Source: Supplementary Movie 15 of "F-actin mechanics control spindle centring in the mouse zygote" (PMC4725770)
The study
The authors film in vitro fertilized one-cell mouse embryos live and disturb actin, microtubules, myosin or the cell cortex, to ask how the chromosomes and spindle are positioned for the first embryonic division. At this stage the maternal and paternal DNA start out in two separate pronuclei.

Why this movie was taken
It is a perturbation experiment. The embryo was injected with RNA for cVCA, a membrane-targeted construct that promotes F-actin nucleation at the cortex and is used to lower cortical tension artificially. It also expresses His-RFP, a histone marker for chromatin (purple, Z-projection over 20 µm), shown over the transmitted-light image in a single panel. The cVCA signal does not appear to be shown as a separate channel. The movie covers the first mitosis, starting around nuclear envelope breakdown, with one picture every 30 min; no clock is printed. Scale bar 10 µm.

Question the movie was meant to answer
How do the two parental sets of chromosomes behave, and where are they in the cell over time, when cVCA is expressed?

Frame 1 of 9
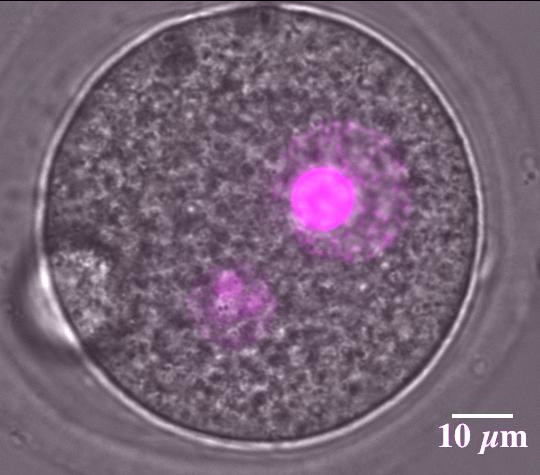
This is a one-cell mouse embryo just before its first mitosis, with the maternal and paternal genomes still held in separate pronuclei. Normally, actin and microtubules bring the pronuclei toward the cell centre. After envelope breakdown, microtubules from acentriolar organizing centres (mouse sperm bring no centrioles) gather both chromosome sets for division, and a central spindle gives two equal daughters. The actomyosin cortex sets the tension of the cell surface. In mouse oocytes, cVCA thickens cortical F-actin through Arp2/3 and drives myosin-II off the cortex, softening it. The experiment asks whether the chromosomes can still meet and centre when tension is lowered this way.

The envelopes still appear to hold, since His-RFP fills two distinct nuclear areas. The pronuclei are not apposed: their centres lie roughly 25–30 µm apart, on either side of the middle of a round cell about 70 µm wide. The larger is probably paternal, as is typical in mouse, but nothing here marks parentage. Its intense, smooth sphere is probably a nucleolus precursor body that has accumulated tagged histone, not condensed chromosomes; the surrounding chromatin is patchy. The smaller pronucleus may lie partly outside the projection. The granular patch at the cortex is probably the polar body overlapping the cell edge.

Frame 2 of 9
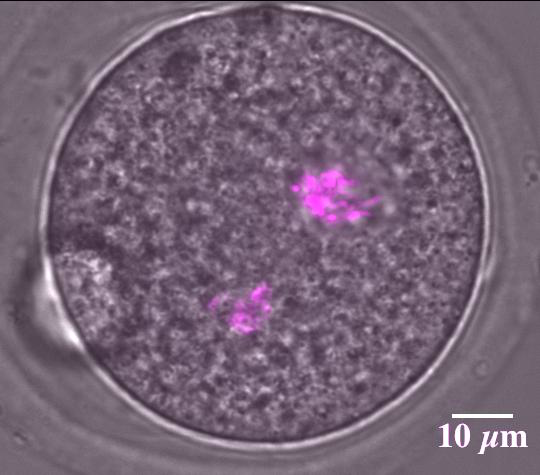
The zygote has entered mitosis with its two parental genomes still apart. Between these frames both chromatin sets condensed: His-RFP changed from diffuse, patchy nuclear signal to compact clumps with short rod-like pieces, as expected when condensin compacts chromosomes under CDK1 activity. The loss of both round nuclear outlines and of diffuse histone signal suggests that the envelopes have broken down, though no envelope marker is shown. The large bright sphere also vanished, supporting its reading as a nucleolus precursor body, which disassembles at mitotic entry.

The larger set now spans about 14 µm, against roughly 22 µm for its pronucleus, and lies on the side that faced the cell centre. The sets remain about 23–24 µm apart, so the small approach may mostly reflect compaction within each former nucleus. Inward pulling by actin or nascent microtubules could contribute, but neither is labelled. The cell stays round; any cVCA softening has not visibly deformed it.

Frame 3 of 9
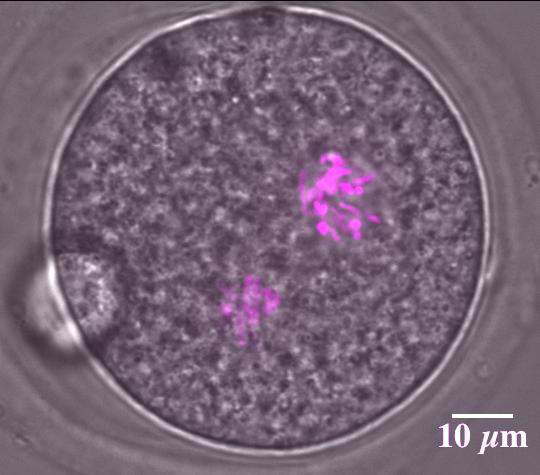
The zygote now appears to be in prometaphase, but over these 30 min it has not brought the two parental genomes together. Their centres remain about 23 µm apart, with no net approach beyond measurement error. This supports the earlier suspicion that the first small approach came mostly from compaction, not sustained inward transport.

Within each set, the chromosomes have rearranged. The larger set has opened from a tight clump into distinct rods and knobs, now about 13–14 µm across, and the smaller has regrouped into fainter, elongated strands, probably lying partly outside the projected depth. Condensation continuing to resolve individual chromosomes could explain this, as could microtubules beginning to capture and push them locally. In other mouse zygotes, microtubules first assemble around each parental set separately (PMC8563290), which would fit two independent rearrangements, but no spindle is labelled here.

Neither set forms a metaphase plate, and the cell remains round. Staying apart at this stage is not in itself a cVCA effect: in the study's control embryo the two sets are also still distinct one hour after the pronuclear picture, though only about 10 µm apart, because its pronuclei were already side by side.

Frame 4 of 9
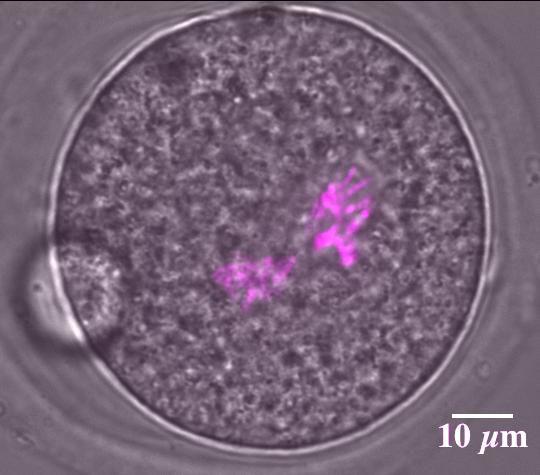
The zygote is now drawing its two parental chromosome sets together. Their centres are about 17 µm apart, down from about 23 µm, and the nearest chromosomes are separated by only about 2–3 µm. Both sets moved, the smaller by about 4.5 µm and the larger by about 3.5 µm, so this is no longer just compaction within each former nucleus. The smaller set came closer to the cell centre, but the larger moved mostly sideways and remains about 12 µm away. The pair's midpoint stays some 5 µm off centre, so gathering is not yet centring.

Microtubules growing around each set and linking the two probably drive the approach, since the chromosomes reorganize as they move. The larger set has lengthened, with many rods now roughly parallel, and the smaller has spread and points a tip toward its partner. Cytoplasmic actin could also contribute; neither is labelled. There is still no common metaphase plate. The cell remains round, and cVCA expression has not prevented the sets from approaching.

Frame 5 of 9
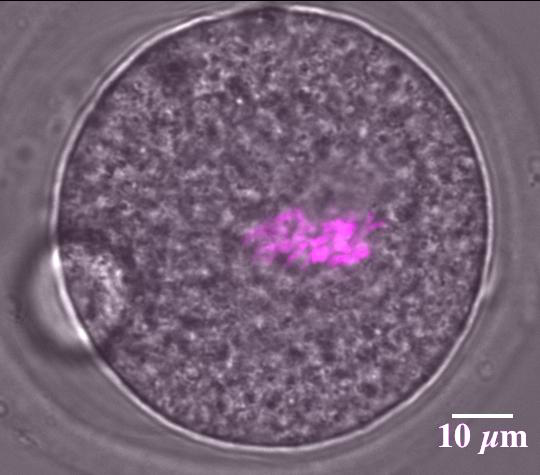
The zygote has now brought its two parental chromosome sets into contact, and they are probably congressing toward a common metaphase plate. The gap between them has closed, leaving one band about 23 µm long and 9 µm wide. It is still too thick and ragged, with chromosome arms projecting at one end, to be a finished plate.

The genomes touch without obviously mixing: a fainter half, probably the smaller set, lies beside a brighter, more compact half, their centres about 11 µm apart. In other mouse zygotes, each set first builds its own spindle and the two then align, keeping the parental chromosomes side by side; that would fit here. A smoother, granule-poor zone flanking one long side may be spindle excluding organelles, though microtubules are unlabelled.

The smaller set travelled about 8 µm, roughly twice as far as its partner. The band remains about 6–7 µm off centre, so cVCA has not blocked gathering, but centring has not improved. The cell stays round.

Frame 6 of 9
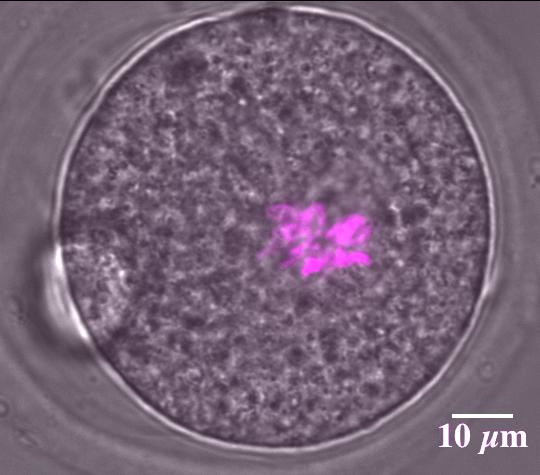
The zygote has gathered its joined chromosomes more tightly but has not visibly settled them into a single flat plate. The chromatin shortened from about 23 to 19 µm while broadening from about 9 to 12 µm, so the chromosomes rearranged rather than simply compacting. Thick clumps now surround a chromatin-poor middle, with fainter strands trailing on the side where the smaller set joined. Microtubules are probably still reorienting and congressing the chromosomes. The open middle could be a prometaphase ring seen obliquely, or the seam between two incompletely fused parental spindles.

Early anaphase is another possibility: clumps now lie on both sides of a partial gap, and roughly two hours have passed since chromosome condensation. But they do not form two clean, parallel sets, so segregation is not established. By the matching picture, the study's control embryo has already split its chromosomes into two masses about 43 µm apart and begun to furrow.

The mass remains about 7–8 µm off centre, so tighter gathering has again brought no centring. The control's joined chromosomes lay only about 2 µm off centre before dividing, so the off-centre position here departs from that one embryo, as reduced tension would predict. The control's pronuclei started closer together, however. The cell stays round, with no furrow.

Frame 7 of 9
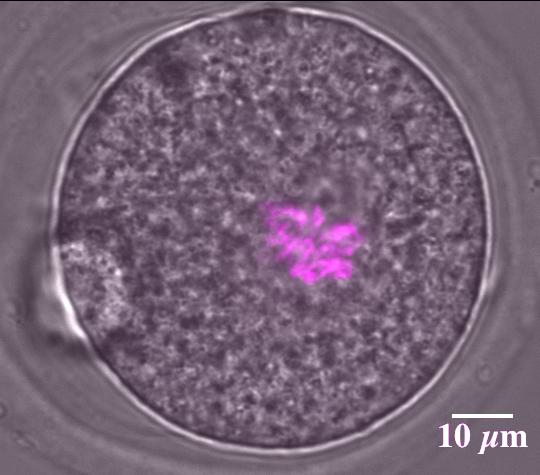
The zygote still appears to be in prometaphase, shuffling its joined chromosomes without separating them. The early anaphase suggested as a possibility last time now looks unlikely: anaphase normally moves sister sets clearly apart within minutes, yet 30 min later His-RFP still marks one irregular mass, about 18 by 13 µm. Chromatin now occupies much of the formerly open middle, and short arms project from the edges. Microtubules are probably still reorienting chromosomes, but no flat plate is visible; a tilted plate could look similarly broad in projection.

Roughly 2.5–3 h have passed since the envelopes probably broke down, longer than the 90–120 min reported for first mitosis in mouse (PMC5575289) and than the 1.5–2.5 h in the study's control embryo. Chromosomes not yet properly attached could be delaying anaphase through the spindle checkpoint, but that checkpoint appears weak in mouse zygotes (PMC10965688). Imaging stress or the misplaced, poorly aligned chromosomes themselves could also slow division; none of these is reported here.

The mass remains about 7 µm off centre, so the extra time has not centred it. The cell stays round and unfurrowed.

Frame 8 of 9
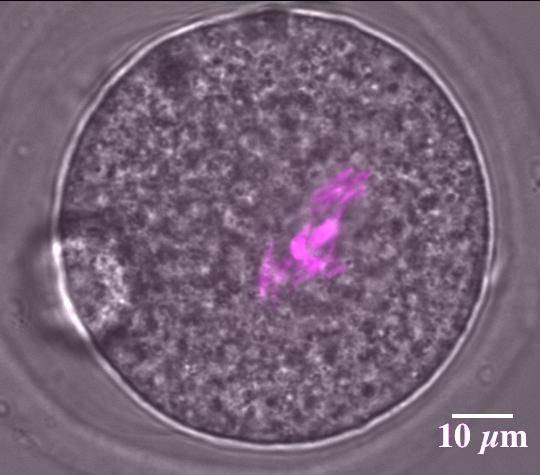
The zygote is probably now attempting anaphase, but its chromosomes are separating abnormally. The compact mass has stretched to about 27 µm, with a sheaf of roughly parallel chromosome arms at one end and a smaller, narrow group at the other, about 18 µm apart. Such opposed groups would fit separase cutting cohesin and spindle microtubules then pulling sisters apart. Yet the brightest His-RFP signal remains between them as thick clumps with trailing strands, so much of the chromatin is lagging or bridging. Faulty attachments, or two parental spindles that never fully aligned, could cause this; neither is visible.

The end groups also look unequal, so an alternative is chromosomes scattered toward the poles without sister separation. The abrupt stretching along one axis, after three frames of compact rearrangement, favours anaphase.

The chromatin remains about 5–7 µm off centre, and no furrow has formed. In the study's control embryo, the first anaphase picture shows two separate masses with nothing visible between them and a furrow already forming. In mouse oocytes, cVCA disturbs chromosome alignment and causes aneuploidy (PMC7125192), so a similar effect is plausible here, but one embryo cannot establish it.

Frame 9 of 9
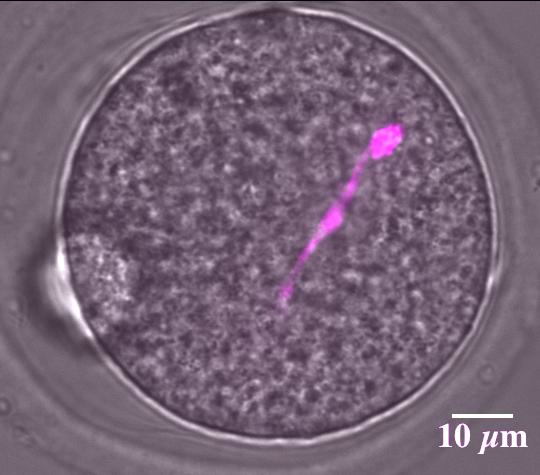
The zygote now looks to be in late anaphase with a chromatin bridge, which strengthens the earlier reading of abnormal segregation. The loose arms and thick central clumps have been drawn into a compact, 5–6 µm mass at one end and a thin tether carrying a central knot, about 36 µm long in all. Such a taut, straight thread suggests spindle elongation pulling on sisters that remain tangled, still joined by cohesin, or wrongly attached; the spindle itself is unlabelled.

The opposite end carries only a faint tip, but the split need not be as unequal as it looks. A dim, blurred His-RFP glow lies about 4–8 µm beyond that tip, stronger than the glow beside the thread, so a sister mass probably sits there outside the 20 µm projection, on a tilted spindle. The two masses would then be about 40 µm apart in projection, close to the 43 µm in the study's control embryo.

The chromatin axis still passes about 7 µm from the cell centre, and the compact mass lies about 12–13 µm from the nearest cortex. The cell remains round as the movie ends, whereas the control furrowed by its first anaphase picture; cVCA, which displaces cortical myosin-II in oocytes, could delay furrowing. Under cVCA, then, this zygote gathered its parental genomes but never centred them; the control did both, though one embryo of each cannot prove that lowered tension caused the off-centre position or the bridge.

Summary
A mouse zygote must bring two separate parental genomes together and place them for an equal division. Actin and microtubules move the chromatin, and the actomyosin cortex sets surface tension. Taking the first frame as zero, the genomes occupied two pronuclei about 26 µm apart. By 30 min both had condensed and the envelopes had probably broken down, yet the sets stayed about 23 µm apart through 60 min. Between 60 and 120 min they closed the gap and touched, probably drawn by microtubules, which are unlabelled. From 120 to 180 min the joined chromosomes rearranged without showing a clear flat plate. At 210 min the chromatin stretched, probably in anaphase, about an hour later than in the study's control embryo. By 240 min it formed a 36 µm thread linking a compact mass, a central knot and a faint tip, with a blurred glow beyond the tip that is probably a sister mass out of depth. The chromatin was never centred, and no furrow formed.

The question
In this embryo the parental sets still found each other but were not precisely centred. Each began about 14 µm from the cell centre on roughly opposite sides (frame 1), stayed apart (frames 2–3), approached (frame 4) and met (frame 5). Their midpoint was already 5–6 µm off centre at the start, and the joined chromatin remained about 7 µm off centre through frame 8, as did the axis in frame 9. In the study's control embryo the pronuclei began side by side about 4 µm off centre, and the joined chromosomes ended only about 2 µm off centre, then split cleanly with a furrow. The cVCA zygote therefore gathered its chromosomes without correcting their position, as expected if fine centring needs cortical tension. The movie answers the behaviour clearly but causation only partly: it is one embryo against one control with a closer starting position, with no tension measurement and no depth information. Whether cVCA had already affected pronuclear positions before filming is unknown.

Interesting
1. Chromatin remained bridged (frames 8–9), and anaphase came 2.5–3.5 h after probable envelope breakdown, against 1.5–2.5 h in the control. Faulty attachments, uncut cohesin, tangled DNA or misaligned parental spindles could cause the bridge. In mouse oocytes cVCA disturbs chromosome alignment and causes aneuploidy, apparently through excess cytoplasmic myosin-II activity (PMC7125192), so the same may hold here. I am fairly sure of the bridge but doubt the apparent inequality, because the glow past the faint tip suggests a sister mass outside the projection. Full-depth imaging with kinetochore and microtubule markers, with myosin-II inhibited or not, would test it.

2. The parental sets waited at least 30 min before approaching and stayed distinguishable when they touched (frames 3–5). This fits the two spindles known to assemble separately in mouse zygotes before aligning (PMC8563290); the control's sets also stayed distinct at first. Confidence is moderate, since brightness differences may come from depth. Live tubulin imaging with parent-specific chromatin labels would test it.

3. The larger pronucleus held a bright His-RFP sphere that disappeared at condensation (frames 1–2), probably a nucleolus precursor body storing excess histone. The control embryo shows the same sphere and the same loss, so cVCA is not the cause. Its disappearance is clear, its identity likely. A nucleolar marker, a DNA dye and varied His-RFP doses would show whether this is normal storage or overexpression.

